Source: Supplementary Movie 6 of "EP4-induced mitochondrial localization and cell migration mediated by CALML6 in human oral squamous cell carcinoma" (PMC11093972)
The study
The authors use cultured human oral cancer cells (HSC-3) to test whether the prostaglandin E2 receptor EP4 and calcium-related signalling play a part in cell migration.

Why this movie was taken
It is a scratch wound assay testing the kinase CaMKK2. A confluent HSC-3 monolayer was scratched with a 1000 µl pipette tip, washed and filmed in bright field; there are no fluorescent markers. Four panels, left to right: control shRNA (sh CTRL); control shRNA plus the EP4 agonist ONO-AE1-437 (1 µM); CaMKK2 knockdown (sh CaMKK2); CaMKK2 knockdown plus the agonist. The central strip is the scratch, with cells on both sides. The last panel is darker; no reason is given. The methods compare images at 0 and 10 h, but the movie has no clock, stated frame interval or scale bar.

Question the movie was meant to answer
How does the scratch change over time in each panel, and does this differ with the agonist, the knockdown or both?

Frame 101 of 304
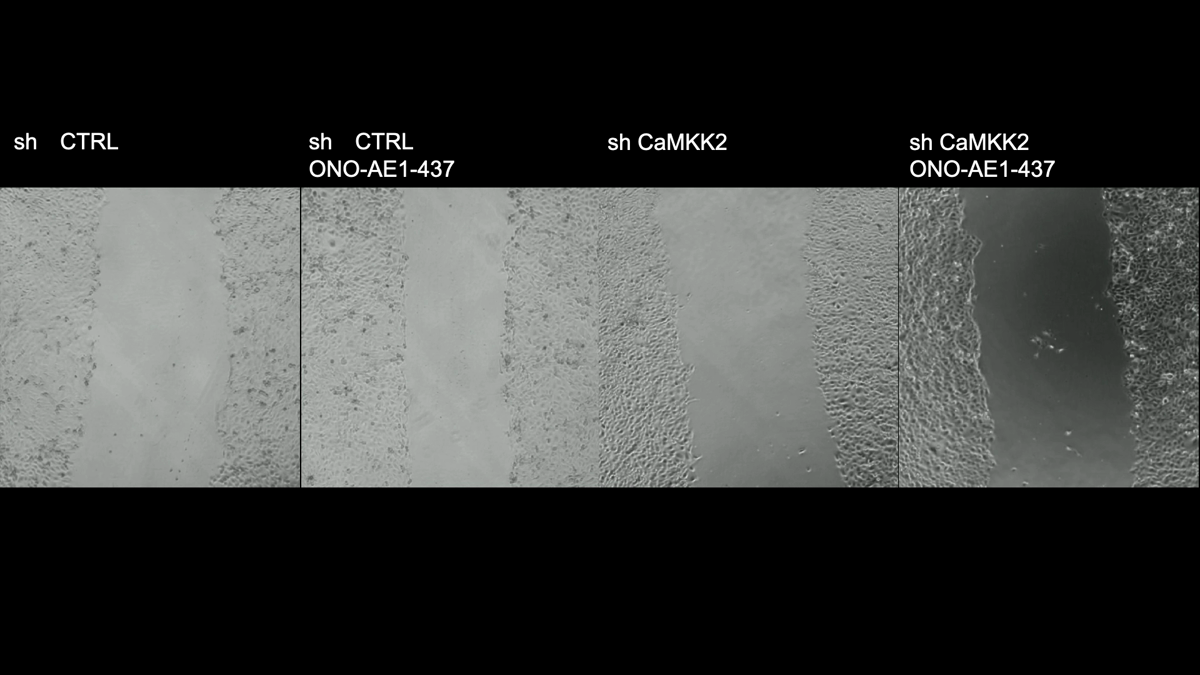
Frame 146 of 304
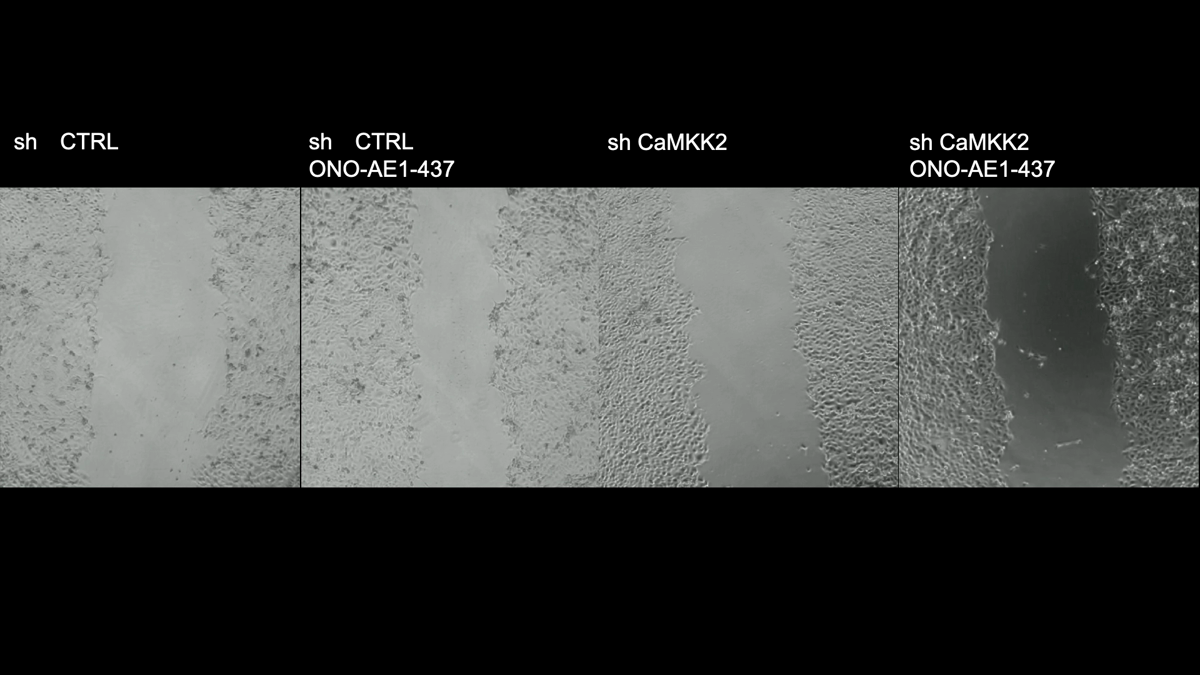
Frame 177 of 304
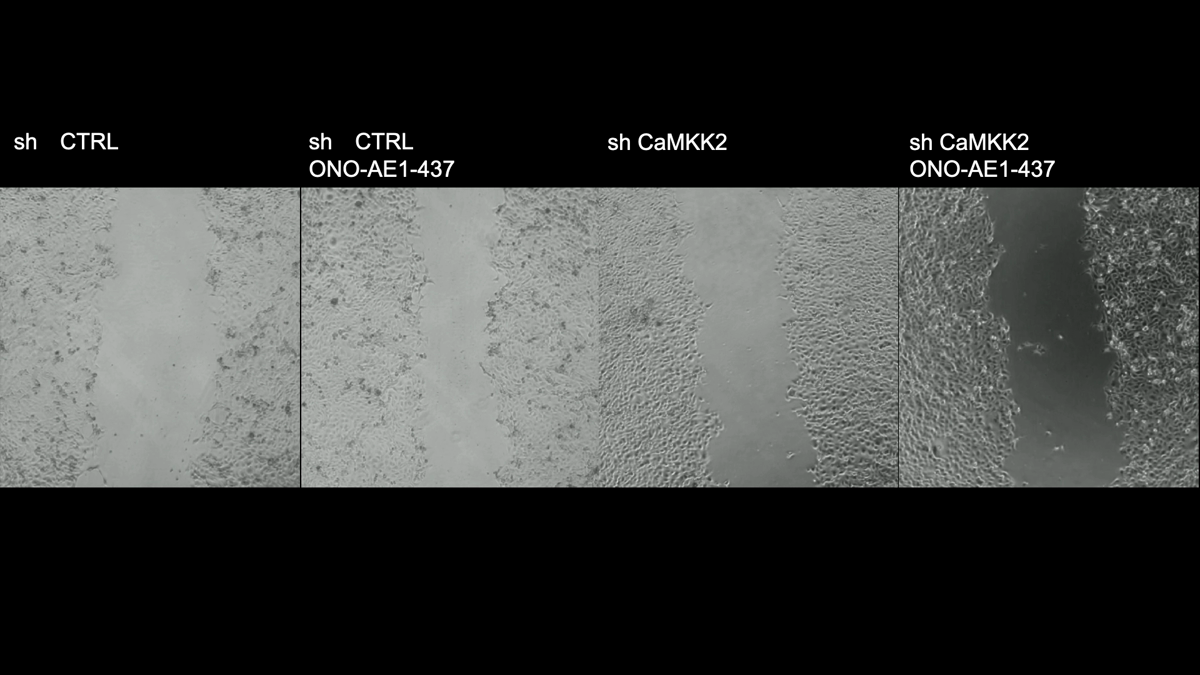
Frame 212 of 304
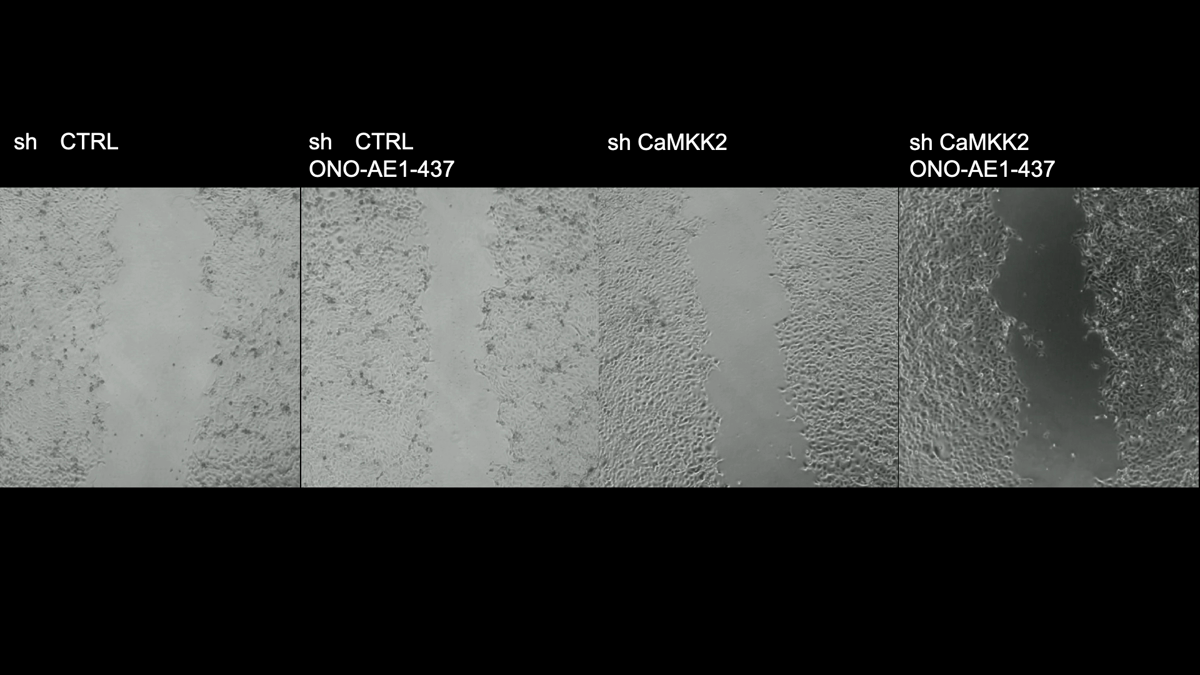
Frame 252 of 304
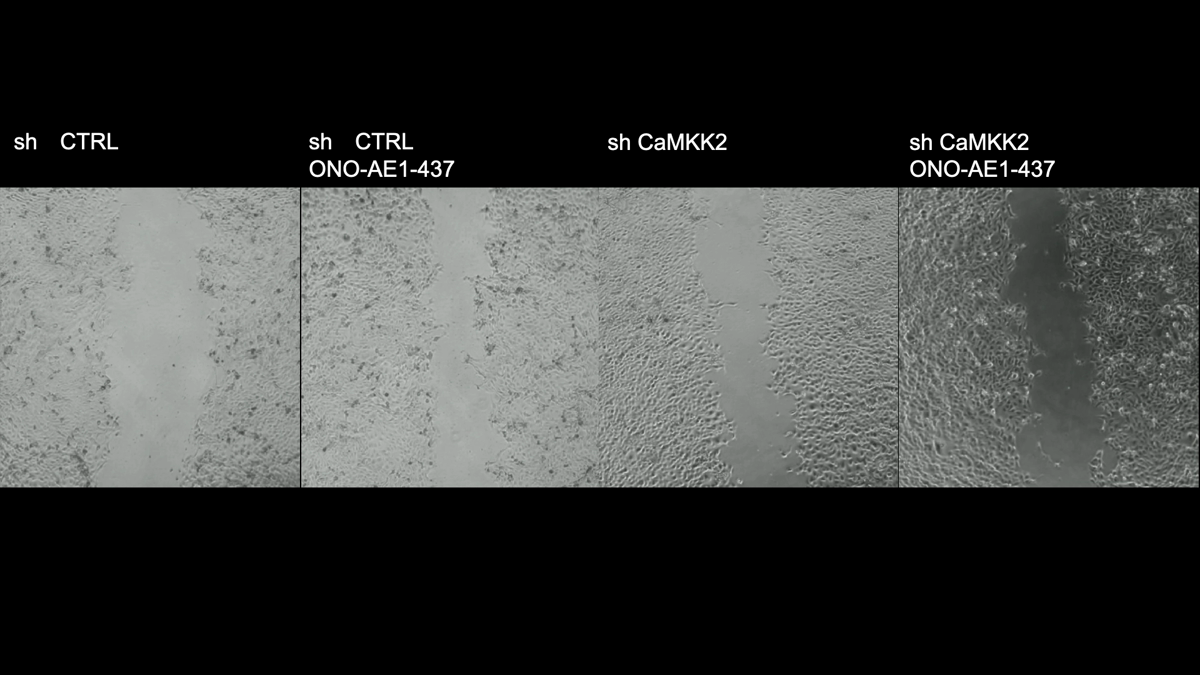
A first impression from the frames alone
Knockdown sheets outrun both control sheets, and the agonist adds nothing visible to them. Seen: early advance is similar in all four cultures. From about frame 101 the control sheets slow, while both knockdown sheets keep covering more ground and end almost equal to each other. If CaMKK2 were needed for migration, knockdown alone should be slower or unchanged, not faster. Inference: CaMKK2 may restrain migration that does not depend on EP4, for example by altering AMPK activity, adhesion turnover or cell crowding. The knockdown cells may instead have started at a different density or health, or be a faster clone. A sheet already moving fast could also hide an agonist effect, so the lack of a gain does not by itself place CaMKK2 downstream of EP4.

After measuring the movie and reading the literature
Kinase-depleted cancer sheets moved farther, not less
In the one example film, both wounds in oral cancer cells depleted of the kinase CaMKK2 closed about 1.5 times as far as the untreated control wound, although the paper's bar chart shows them closing slightly less; this is a mismatch to resolve and not evidence that the kinase slows cells.

Say first what is missing: no replicate wounds, no rescue, no density measure, no clock. The related tests in the paper came out against a CaMKK2 brake.

The authors propose that EP4 drives oral cancer cell migration through CaMKK2, so cells lacking the kinase should move no faster than controls. In this movie they do: 2 of 2 knockdown wounds close more distance than 2 of 2 controls. The file has 15 distinct images. Advance is broadly similar up to frame 101 (36-45 px, untreated control slowest); then controls add 42 and 48 px, knockdown sheets 81 and 73. Totals are 80, 93 with agonist, 124 in knockdown and 119 in knockdown plus agonist. The claim must be narrowed to untreated control: as a share of the starting gap, agonist-treated control (70%) equals knockdown (74, 71%), and at matched gap width all three move at about 8.5 px per image against 4.5.

Cause is untested. The paper's replicates oppose a CaMKK2 brake: knockdown alone averages about 77% of control with one shRNA and 84% with another, n=4 each, read by eye. The CaMKK2 inhibitor STO-609 gives 40 v 46 px. I favour a difference of these wounds or cultures unrelated to CaMKK2, at about 65%. Evidence against me: knockdown closure lies outside the roughly 42-54% of all five untreated controls in the movies measured (timing unknown), and both knockdown wounds agree. An NAC-treated wound also reached about 60%, so fast agonist-free wounds are not unique to the knockdown.

The useful remainder is a disagreement inside the paper. Fig 5D's example images appear to be these wounds. The authors' drawn lines, traced by hand, give about 160 and 165% of control for the two knockdown wounds, above the highest plotted knockdown points in Fig 5D (about 97% and 113%). The 0 h lines for control plus agonist sit about 15 px outside the visible margin, giving 199% where the movie gives about 117%. The figure is coarse and plotted points may average several fields, so this shows an unrepresentative example, not why.

The absence of agonist gain in knockdown is real in this one pair and already plotted. It cannot alone place CaMKK2 below EP4, because a fast sheet may have little room to respond.

Nearest other paper opened, PMC7109629, links CaMKK2 to stress fibres and reports slower cells in a related deficiency.

Deciding test: source data and all wounds scored blind as percent closure over real time, with rescue by shRNA-resistant CaMKK2.

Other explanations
1. CaMKK2 restrains EP4-independent migration: about 7%. For: 2 of 2 knockdown wounds fast and outside 5 of 5 untreated controls; p-AMPK lower in knockdown (Fig 5C). Against: two shRNAs averaged over n=4, and STO-609, show no gain. Rescue was not done.
2. Mislabelled panels or unequal filming intervals: about 13%. For: movie and bars disagree; there is no clock. Against: labels follow Fig 5D's order and fields; early rates are alike.
3. Unhealthy control sheets: about 10%. For: dark bodies rose from about 5 to 17-20 per 10,000 px as controls slowed. Against: they also rose in knockdown (28 to 49; 80 to 97), and optics differ, so the counts cannot be compared.
4. Segmentation or contrast artefact: under 3%. Three thresholds agree; contours follow visible edges.
5. Speed ceiling hides an agonist effect in knockdown (a separate question): not excluded. EP4-overexpressing cells closed at least 136 px in another movie of uncertain scale.

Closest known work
PMC11093972 (source, opened): same assay, cells and apparently the same wounds; its mean for knockdown is opposite, its lack of agonist gain the same. New here: only the measured mismatch between this movie with Fig 5D's images and Fig 5D's bars.
PMC7109629 (opened, passages): nearest other paper opened. CaMKK2-AMPK-VASP in stress fibres; myosin-18B loss resembles CaMKK2-defective cells and gives slower, less directional single cells. Different assay, opposite direction.
Abstracts only, not opened: PMC9372137 (PTEN loss activates AMPK and speeds collective migration: opposite to what rival 1 needs); PMC4714978 (AMPK-VASP, contractile bundles); PMC13712449 (STO-609 lowers gastric cancer cell migration); PMC10714474 (bufalin targeting CAMKK2 in cholangiocarcinoma).
Five searches of open titles and abstracts found no paper in which CaMKK2 loss speeds sheet migration.

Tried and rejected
Segmentation artefact: rejected.
Starting width: percent closure and matched-width rate remove the lead over control plus agonist, not over untreated control.
Dating Fig 5D's 10 h images: shape matches peak at different stills (indices 5, 10, 6, 2, counting from 0), but lines are freehand, the figure coarse and the last match flat; no conclusion about timing.
Cell health from dark bodies: not comparable across optics.
Gap tracing in other movies fails once wounds close (some agonist and overexpression panels); those late values were not used.
Other wounds without agonist at still 16: shCALML6 56 px (about 50%), NAC 78 px (about 60%), so one further agonist-free wound also exceeds all five controls.
Not run: cell density, rescue, replicate wounds, real time.

